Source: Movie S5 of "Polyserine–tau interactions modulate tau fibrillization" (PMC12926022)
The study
The authors use cultured human cells and purified proteins to ask whether and how polyserine-rich domains, found in the nuclear speckle proteins SRRM2 and Pinin (PNN), affect tau aggregation.

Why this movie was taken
It follows added tau seeds in cells with PNN-positive mitotic interchromatin granules (MIGs), speckle-protein assemblies associated with mitosis. The cells are HEK293T tau biosensor cells, carrying CFP/YFP-tagged tau microtubule-binding domain with the P301S mutation (green, the cells' own tau reporter). PNN-Halo is magenta; nuclei are stained with Hoechst (blue). Sonicated, fluorescently labelled recombinant tau fibres (seeds, white) were transfected just before imaging. The legend gives JF646 for PNN and JF549 for seeds; the methods appear to give the reverse. Single merged panel. Images every 10 min for 16 h, starting immediately after transfection; no clock is printed, and each image is repeated in the file (about 95 distinct frames). Scale bar 10 µm.

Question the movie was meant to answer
Where do the added seeds go relative to PNN-containing structures, and where and when, if at all, does the cells' own tau signal change?

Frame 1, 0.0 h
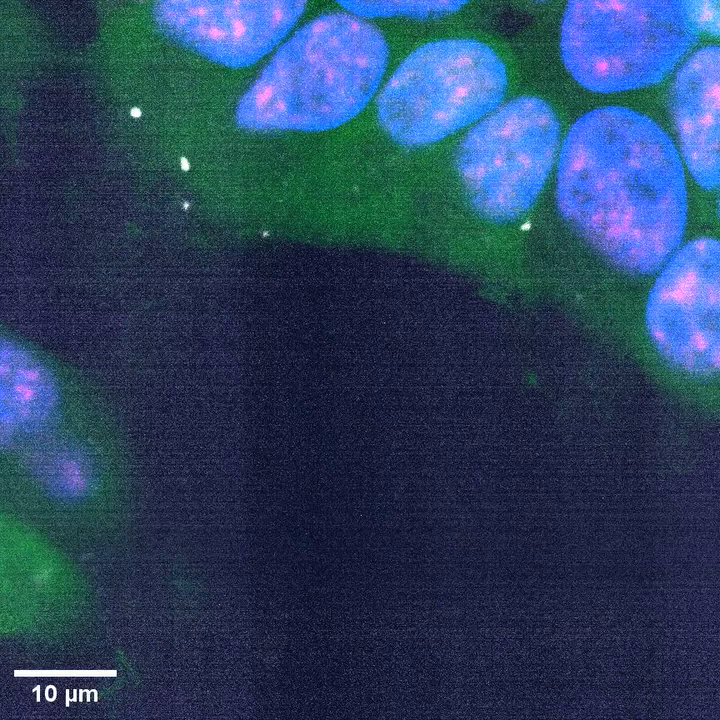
These HEK293T cells make their own tau repeat domain carrying P301S, a mutation that makes tau easier to template, and here it is still soluble: the reporter fills the cytoplasm diffusely, with no obvious bright inclusions. Aggregation normally needs a seed, a fibre end onto which soluble tau can add by adopting its fold. The seeds have just been delivered, and a handful of compact seed particles lie along the colony's edge, one of them close beneath a nucleus. A single merged image cannot tell whether they are in the cytosol, in endosomes or still outside in transfection complexes; only cytosolic seeds could meet the reporter.

PNN, a speckle protein with a polyserine-rich stretch, is concentrated in irregular nuclear patches lying between darker areas that are probably nucleoli. This is the interphase arrangement: the nuclei are smooth and intact, and I see no condensed chromosomes or clear cytoplasmic PNN granules. In mitosis, speckles are known to disassemble as the envelope breaks down, and their proteins gather into MIGs in the cytoplasm. The envelope now keeps most PNN away from the seeds. The experiment asks whether seeds meet PNN assemblies once division releases it, and whether the cells' tau then converts there.

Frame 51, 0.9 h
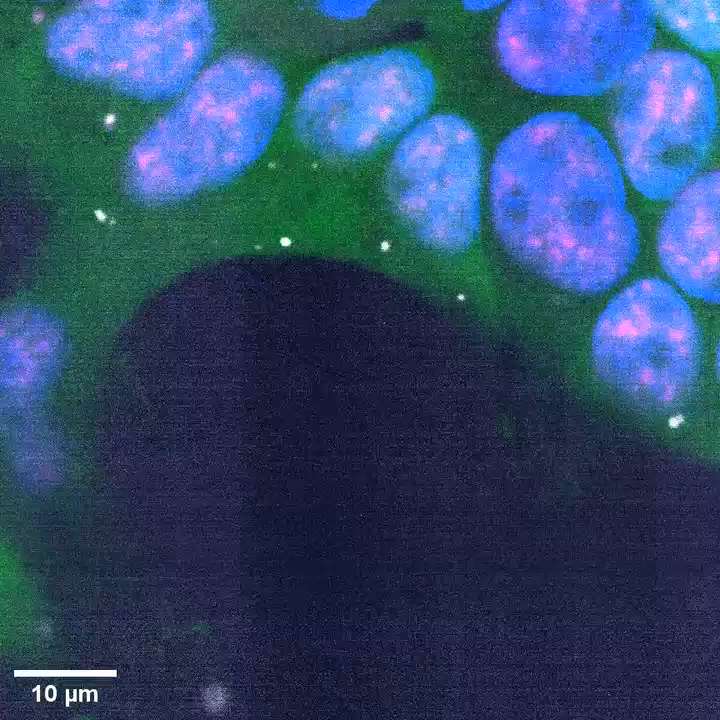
The cells are gathering more seeds, but their own tau has not visibly responded. New seed particles appear one after another from 0.3 h, mostly over the thin cytoplasm at the colony margin, so transfection complexes are probably still settling and sticking. The particle beside the nucleus overlaps its rim at 0.4 h, then fades and is lost by 0.9 h; it probably left the focal plane, and nothing here shows nuclear entry. The reporter stays diffuse, as expected if most seeds are still on the surface or in endosomes, or if any growth on them is too small to see.

The nuclei remain in interphase and keep PNN in their speckles, apart from the seeds. One small PNN-positive spot comes into view outside the nuclei, beyond the leftmost nucleus of the row. It could be a cytoplasmic granule left from an earlier division, but its origin is unclear. Meanwhile the colony spreads toward the neighbouring cells, narrowing the gap between them.

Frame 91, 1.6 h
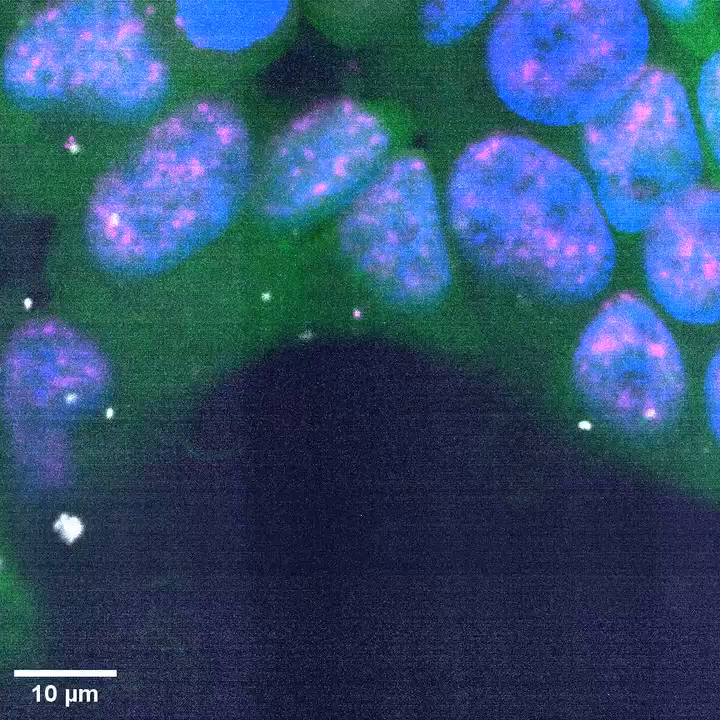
Seeds and cytoplasmic PNN now lie side by side in cells still in interphase, so contact may not have to wait for division. At 1.5 h a PNN-positive spot appears beside a seed below the middle nuclei; by 1.6 h the two largely overlap. A similar pair sits to the left of the nuclear row. These could be seeds meeting small PNN granules left from an earlier mitosis, or PNN collecting on seeds. Seed dye leaking into the PNN channel, offset by movement between exposures, could mimic a pair, but a few PNN spots elsewhere have no seed. The focal plane also seems to shift, so some may simply have come into view.

Other seeds now overlie nuclei, which in one plane does not show entry. A large clump drifts in and settles in the gap, supporting continued deposition. The reporter remains diffuse, with no clear inclusion at either pair, so proximity has not produced visible conversion. The colony margin advances about 8 µm, its nuclei following.

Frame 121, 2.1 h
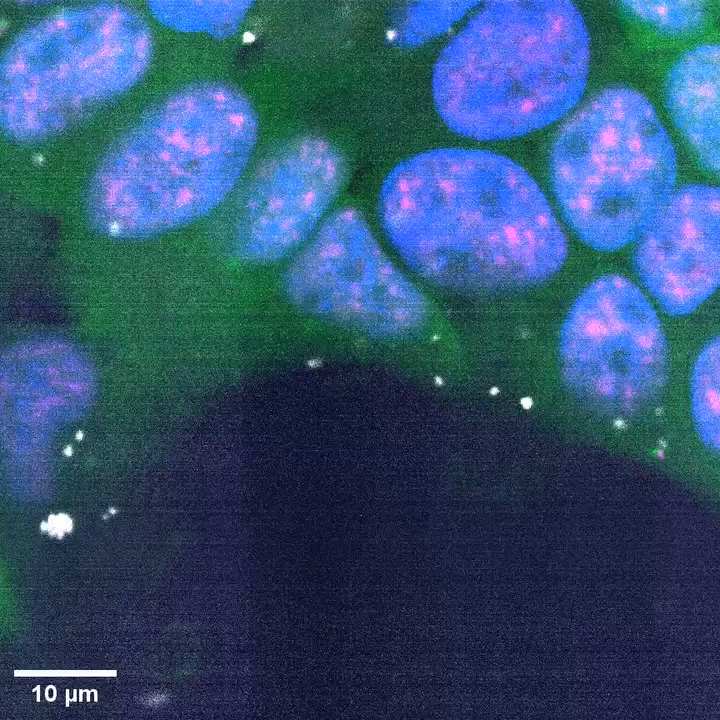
The right margin now gives the first hint of tau conversion, and PNN is beside it. A seed that overlapped PNN at the rim of the rightmost nucleus at 1.6 h probably moves clear of it by 1.8 h. From 2.0 h a seed-PNN particle there has a reporter-bright speck less than 1 µm away. Movement between exposures could shift the signals, and the speck changes side between images, but seed dye or PNN alone should not brighten the reporter. It is faint, so conversion is only possible at this stage.

The other contacts look short-lived or only partly sampled by this focal plane. Both pairs from 1.6 h can still be made out at 1.8 h, but their PNN part is lost by 2.0 h, so drift out of focus is as likely as separation. Two PNN spots between the upper cells at 1.8 h have no seed, so extranuclear PNN does not require one.

The seeds over the two left nuclei were probably above or below them: one now lies clear of its nucleus and the other at the rim. The nuclei remain in interphase. The brighter reporter beside the wedge-shaped nucleus is diffuse, probably thicker or higher-expressing cytoplasm.

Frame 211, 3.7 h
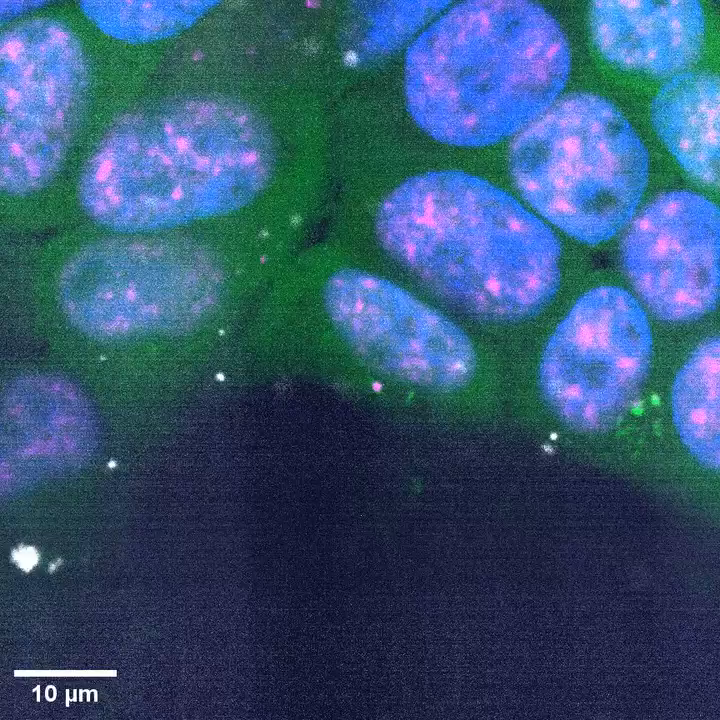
One cell is now converting its own tau, and PNN lies where conversion begins. In the cytoplasm between the two rightmost nuclei, the reporter speck seen at 2.0 h recurs beside a seed, with PNN at 2.3-2.5 h. By 3.0-3.2 h its excess over the cytoplasm has about doubled, and reporter puncta sit directly against a bright PNN spot with little space between them. By 3.7 h they form a cluster of two brighter spots and many finer ones. A few seeds have probably reached the cytosol and begun recruiting soluble reporter at or beside a small PNN granule. PNN is lost from view in some images and no longer clear at 3.7 h, so it accompanies the start but is not shown to cause it. Reporter trapped in vesicles could look similar; persistence and growth favour aggregation. The surrounding reporter stays diffuse.

Both flanking nuclei are in interphase, so conversion here did not wait for visible division. Beneath the elongated nucleus, a second PNN spot persists from 3.2 h; a faint reporter patch abuts it at 3.6 h, and another speck lies about 3 µm away. Elsewhere, one cell slides its nucleus past its neighbour, and seeds remain without visible conversion.

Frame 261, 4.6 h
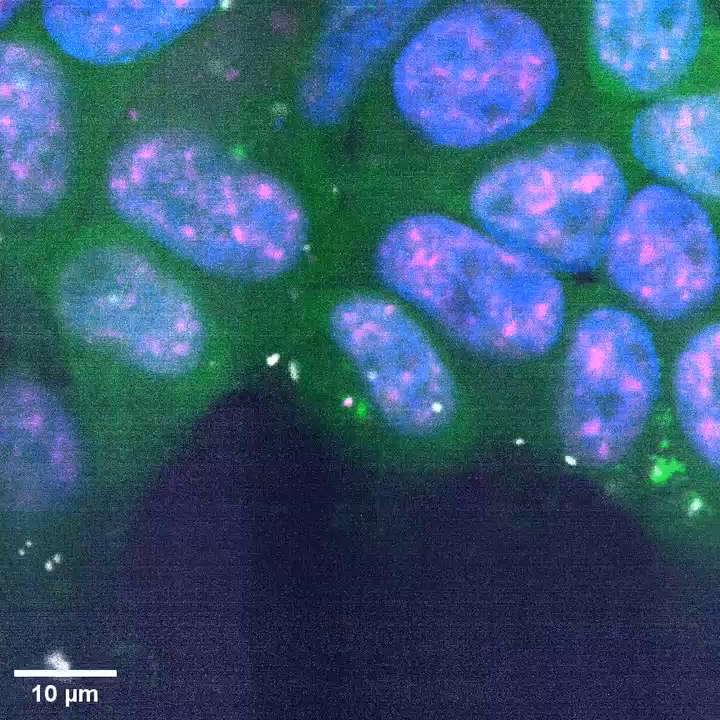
The rightmost marginal cell keeps converting tau: its scattered puncta persist and gather into a brighter, irregular inclusion about 3 µm across by 4.6 h. This favours templated aggregation over reporter trapped in vesicles, though clustering as well as growth could enlarge it. Seeds lie nearby, and one just beyond it now overlaps reporter signal, but I see no clear PNN there now.

The cell with the elongated nucleus offers a clearer case of growth at PNN. Its persistent extranuclear PNN spot carries seed signal at 3.9-4.1 h, and reporter patches press against it on both sides at 3.9 h. One patch still touches it at 4.3 h, and by 4.6 h a compact inclusion sits about 1.5 µm away. Seeded tau is probably growing beside a PNN granule. A faint patch was already nearby at 3.6 h, so whether the seed or the reporter met PNN first is unresolved.

A third reporter spot, faint at 4.1 h and distinct by 4.5 h, emerges beside the upper-left elongated nucleus where seeds lie, without obvious PNN. All three sites are cytoplasmic, in interphase cells, and most reporter remains diffuse.

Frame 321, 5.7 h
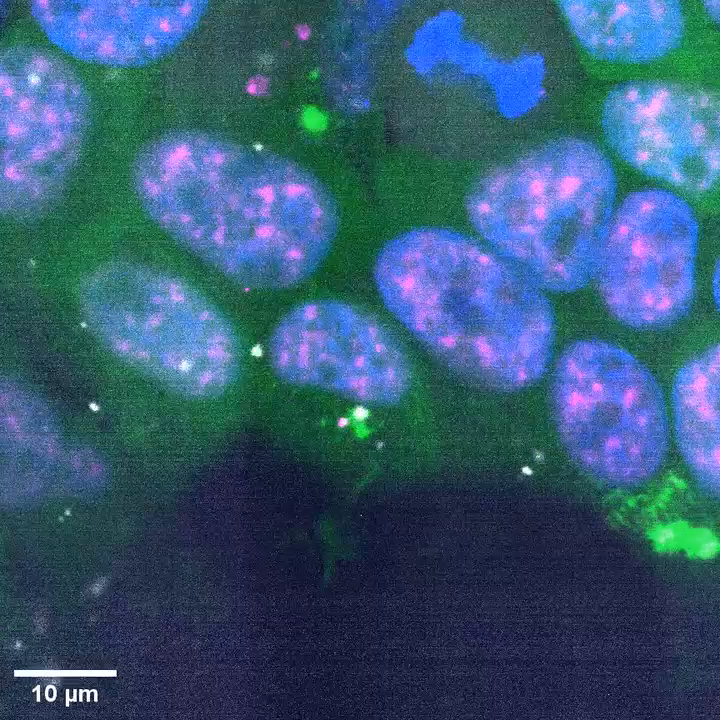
One cell enters mitosis and its speckles disassemble: the round upper nucleus still has an outline at 5.2 h, condensed chromosomes by 5.3 h and a compact plate, probably metaphase, by 5.7 h. PNN becomes mostly diffuse, leaving only tiny spots near the chromosomes. This cell shows no seed or tau inclusion, so PNN release alone has not triggered conversion.

Tau conversion accelerates in the rightmost marginal interphase cell. Its inclusion is now at least 7 µm long, with a mesh of fine aggregates beside it, so soluble reporter is probably adding at many ends as pieces cluster. Below the elongated nucleus, reporter surrounds the seed-bearing PNN spot at 4.8 h and still embraces the PNN spot at 5.3 h, when another seed arrives. By 5.7 h the inclusion touches that seed, with PNN at its edge, so tau grows in contact with a PNN granule here.

The third reporter site, above the upper-left nucleus, stays small until 5.5 h, then becomes a 3 µm inclusion at 5.7 h, by growth or refocusing. Two PNN granules lie 5-9 µm away in paler cytoplasm without an in-plane nucleus. They may be MIGs in another dividing cell or cytoplasmic speckles, which form without mitosis (PMC9934293). They do not overlap tau.

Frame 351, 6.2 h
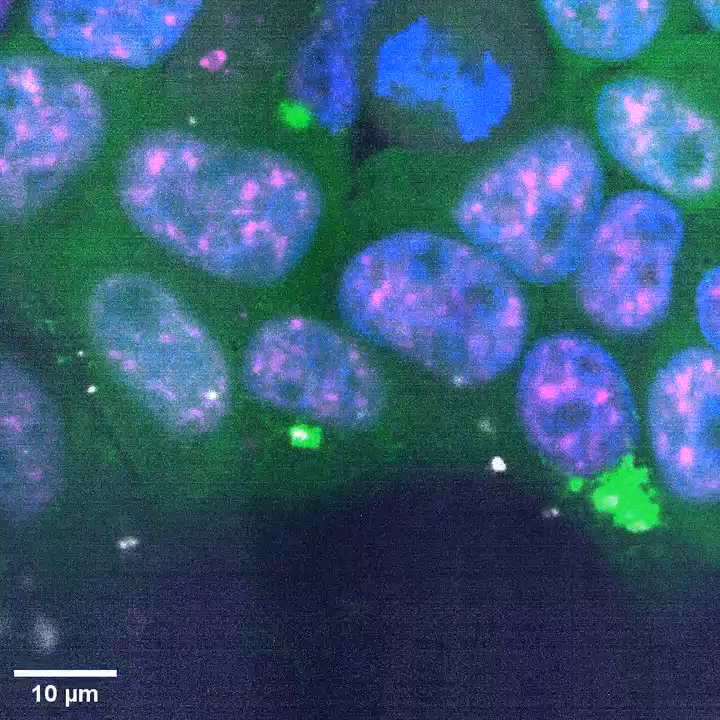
Converted tau is now consolidating. In the rightmost marginal interphase cell, the fine mesh and the bright bar merge by 6.0 h into one ragged mass about 7 µm across, pressed between the two nuclei, with a few small satellites. Gathering of existing aggregates probably explains this rapid change better than new growth alone; transport along microtubules, as in aggresome formation, is one possible mechanism.

Below the elongated nucleus, tau closes around the seed, which lies inside a compact 3 µm inclusion by 6.0–6.2 h, as expected if it templates reporter. The neighbouring PNN spot persists to 6.0 h and is lost at 6.2 h, through defocus, dispersal or masking by the inclusion. A small PNN spot above this nucleus has neither seed nor aggregate, so PNN alone is not enough.

Tiny reporter puncta appear near seeds beside the lower-left nucleus, possibly a fourth site. The mitotic cell stays in metaphase without tau aggregates, and the upper-left inclusion remains apart from the PNN granules.

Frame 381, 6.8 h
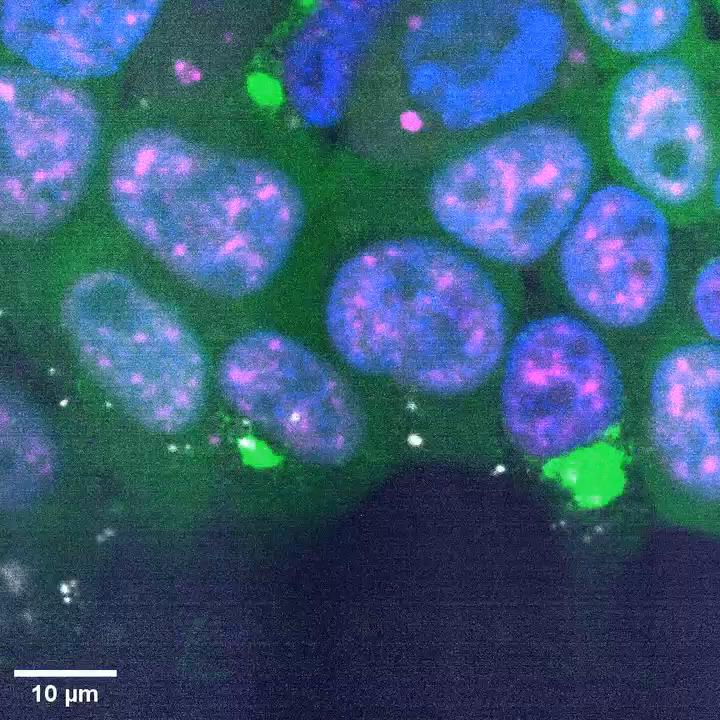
The first mitotic cell now begins to leave mitosis, with its released PNN gathered into what are probably MIGs. Its chromatin, compact at 6.2-6.4 h, spreads by nearly half at 6.6 h, from about 93 to 133 µm², and has a smooth oval outline by 6.8 h, so a nucleus is probably reforming. I see no anaphase and no second chromatin mass; slippage, or a sister outside the plane, could explain this. Tiny PNN specks around the chromosomes at 6.4 h give way to larger granules by 6.6 h and one about 2 µm across at 6.8 h. Condensate fusion while reimport has hardly begun could produce this, though granules may also have moved into focus. No seed or tau inclusion touches them, and this cell's reporter is dim, so it tests the idea only weakly.

In the rightmost marginal interphase cell, ragged aggregates compact into a smoother, nearly solid mass about 8 µm across. Beneath the elongated nucleus, tau grows around its seeds to about 4 µm, with fine puncta nearby. A PNN spot returns about 4 µm away, favouring defocus over dispersal. Beside the upper-left nucleus, small aggregates now trail from the inclusion. The possible fourth site has not developed.

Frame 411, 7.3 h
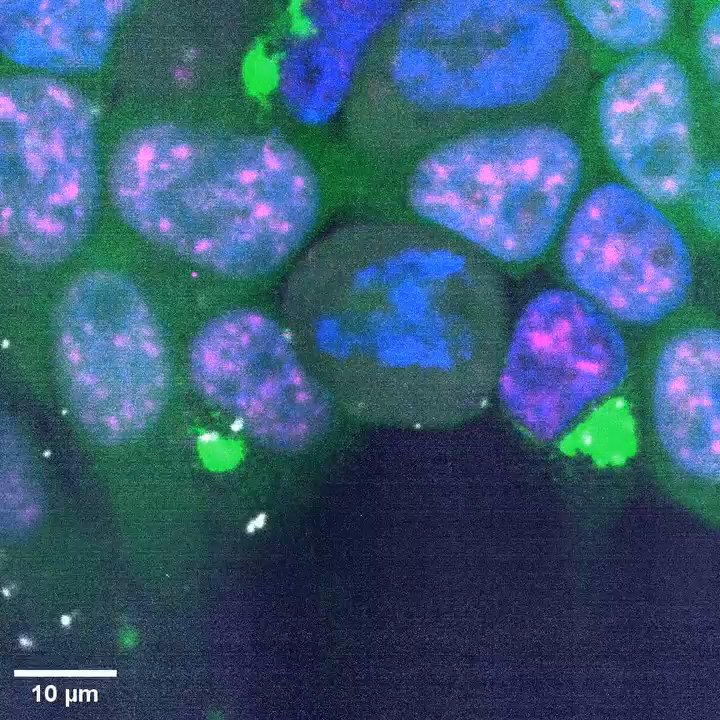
A second cell enters mitosis, and this one has seeds at hand. The large central nucleus is intact at 6.9 h; by 7.1 h its envelope has broken down, its chromosomes are condensed and the cell is rounded. PNN leaves the speckles and becomes mostly diffuse, so the cell is now a better test of whether released PNN helps seeding. Two seeds lie at its lower edge, perhaps still outside or in endosomes. They touch no clear MIG and no tau inclusion has formed. The chromosomes form a branched mass by 7.3 h, either unaligned prometaphase or a multipolar spindle.

The first cell to enter mitosis now has one large, smooth-edged nucleus, about 17 µm long with clear internal spaces, and no sister nucleus in view. It has few PNN spots as yet, so reimport lags behind nuclear reassembly. Its large PNN granule is lost after 7.1 h, by dissolution or defocus.

Established tau inclusions persist in interphase cells. The one beneath the elongated nucleus rounds up to nearly 5 µm, with seeds at its edge and a PNN spot nearby until about 7.0 h. The upper-left inclusion extends along its nucleus, and the rightmost mass, now enclosing small seeds, lies against a flattened nuclear face.

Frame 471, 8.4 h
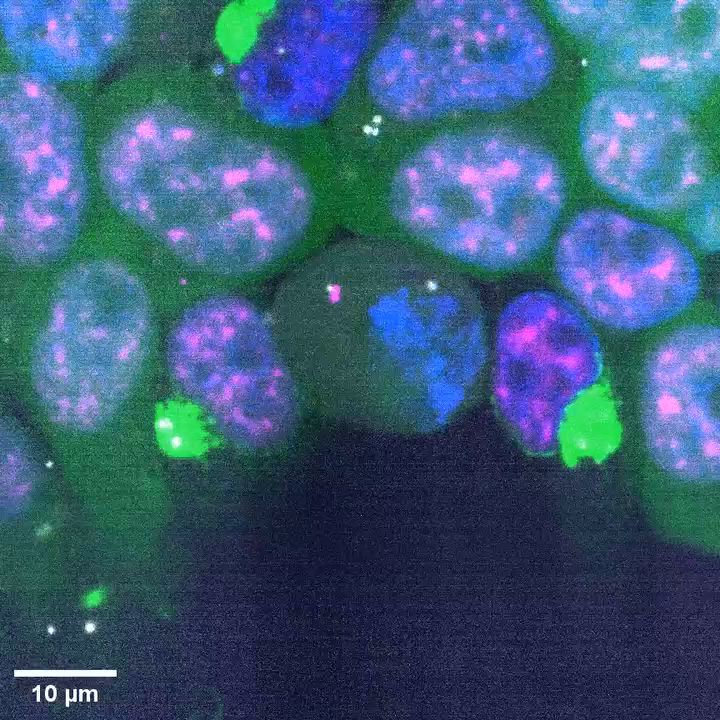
The second mitotic cell now gives the clearest contact between seeds and mitotic PNN. A PNN granule, probably a MIG, touches a seed at the cell's edge at 8.0 h, and a similar pair lies elsewhere in the cell at 8.2 and 8.4 h. The two signals swap sides, which a fixed colour offset would not do, and another seed has no PNN. Its reporter stays dim and diffuse, so contact has not yet caused visible conversion. Its chromosomes remain condensed and keep turning without anaphase, consistent with prolonged prometaphase. The first mitotic cell resumes interphase: PNN spots appear in its nucleus from 7.5-7.6 h and sharpen by 8.4 h, about an hour after its chromatin spread.

Converted tau begins to mark nuclei. Reporter traces part of the rim beside the rightmost mass from 7.8 h, and a small reporter-bright spot lies over the upper-left inclusion-bearing nucleus, moving with it. It may be inside, but a seed or aggregate above the nucleus is not excluded. The inclusion below the elongated nucleus encloses two seeds, and the rightmost mass indents its nucleus. A spot in the lower-left cell sharpens to about 2 µm near seeds, probably a new inclusion, without visible PNN.

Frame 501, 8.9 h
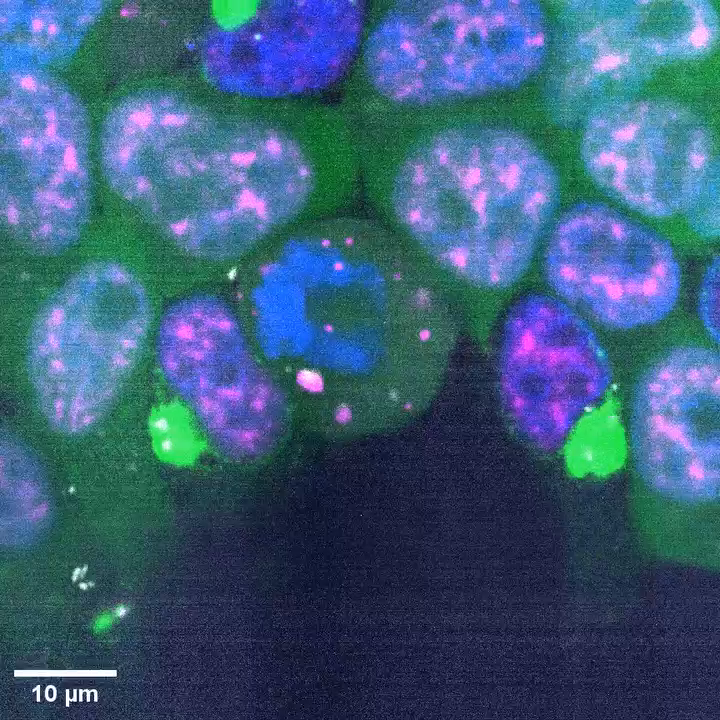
The second mitotic cell is condensing more of its released PNN into MIGs, and seeds now share the largest of these assemblies. Only a few PNN spots, mostly paired with seeds, are in view at 8.5 h; small seed-free granules appear by 8.7 h and are more numerous by 8.9 h, so MIGs do not need seeds to form. Below the chromosomes, PNN and seed signals overlap in a body 2–3 µm across from 8.7 h. MIGs may be capturing seeds, or seeds may be gathering PNN. A bright seed at the cell's edge carries little PNN, which argues against simple dye leakage. The reporter stays dim and diffuse, with no visible conversion at the contact.

The chromosomes curve around a clear centre without anaphase, almost two hours after envelope breakdown, suggesting a delayed prometaphase, perhaps with abnormal spindle geometry.

In interphase cells, the two marginal inclusions become smoother and more compact. The small lower-left inclusion persists with a seed against it from 8.5 h, favouring seeded growth there without visible PNN.

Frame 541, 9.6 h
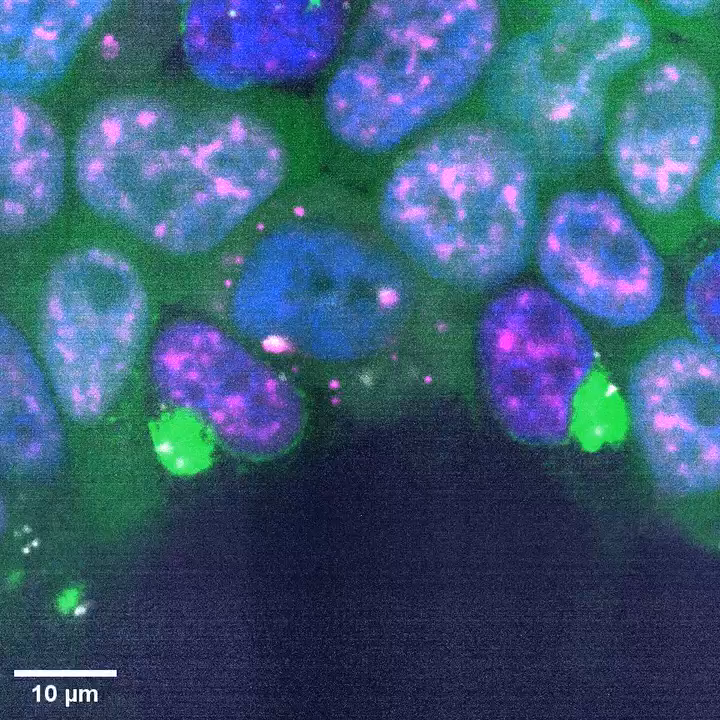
The second mitotic cell leaves mitosis without visibly dividing. Its chromosome ring softens and spreads by 9.1-9.2 h, then becomes one smooth, oval nucleus about 16 µm long by 9.6 h, while the rounded cell flattens. I see no anaphase, which favours mitotic slippage after the long arrest, though a brief division between frames or a sister out of plane is not excluded.

The new nucleus has no clear speckle pattern yet, and PNN remains in cytoplasmic MIGs, as expected if reimport lags behind nuclear reassembly. The seed-PNN body persists at the nuclear edge. A second PNN granule, touching seed signal from 9.1-9.2 h, overlies the nucleus by 9.6 h, either trapped inside or above it. These contacts thus outlast mitosis, yet the reporter here stays dim and diffuse.

Converted tau marks more of the nuclear surface: a thin reporter line now follows the rim in both marginal inclusion-bearing cells. Over the upper-left inclusion-bearing nucleus, the small reporter spot persists, and reporter rods come into view there from 9.2 h as the nucleus moves further into the field. They may be nuclear aggregates, or cytoplasmic ones folded against the nucleus. The lower-left inclusion remains beside its seed.

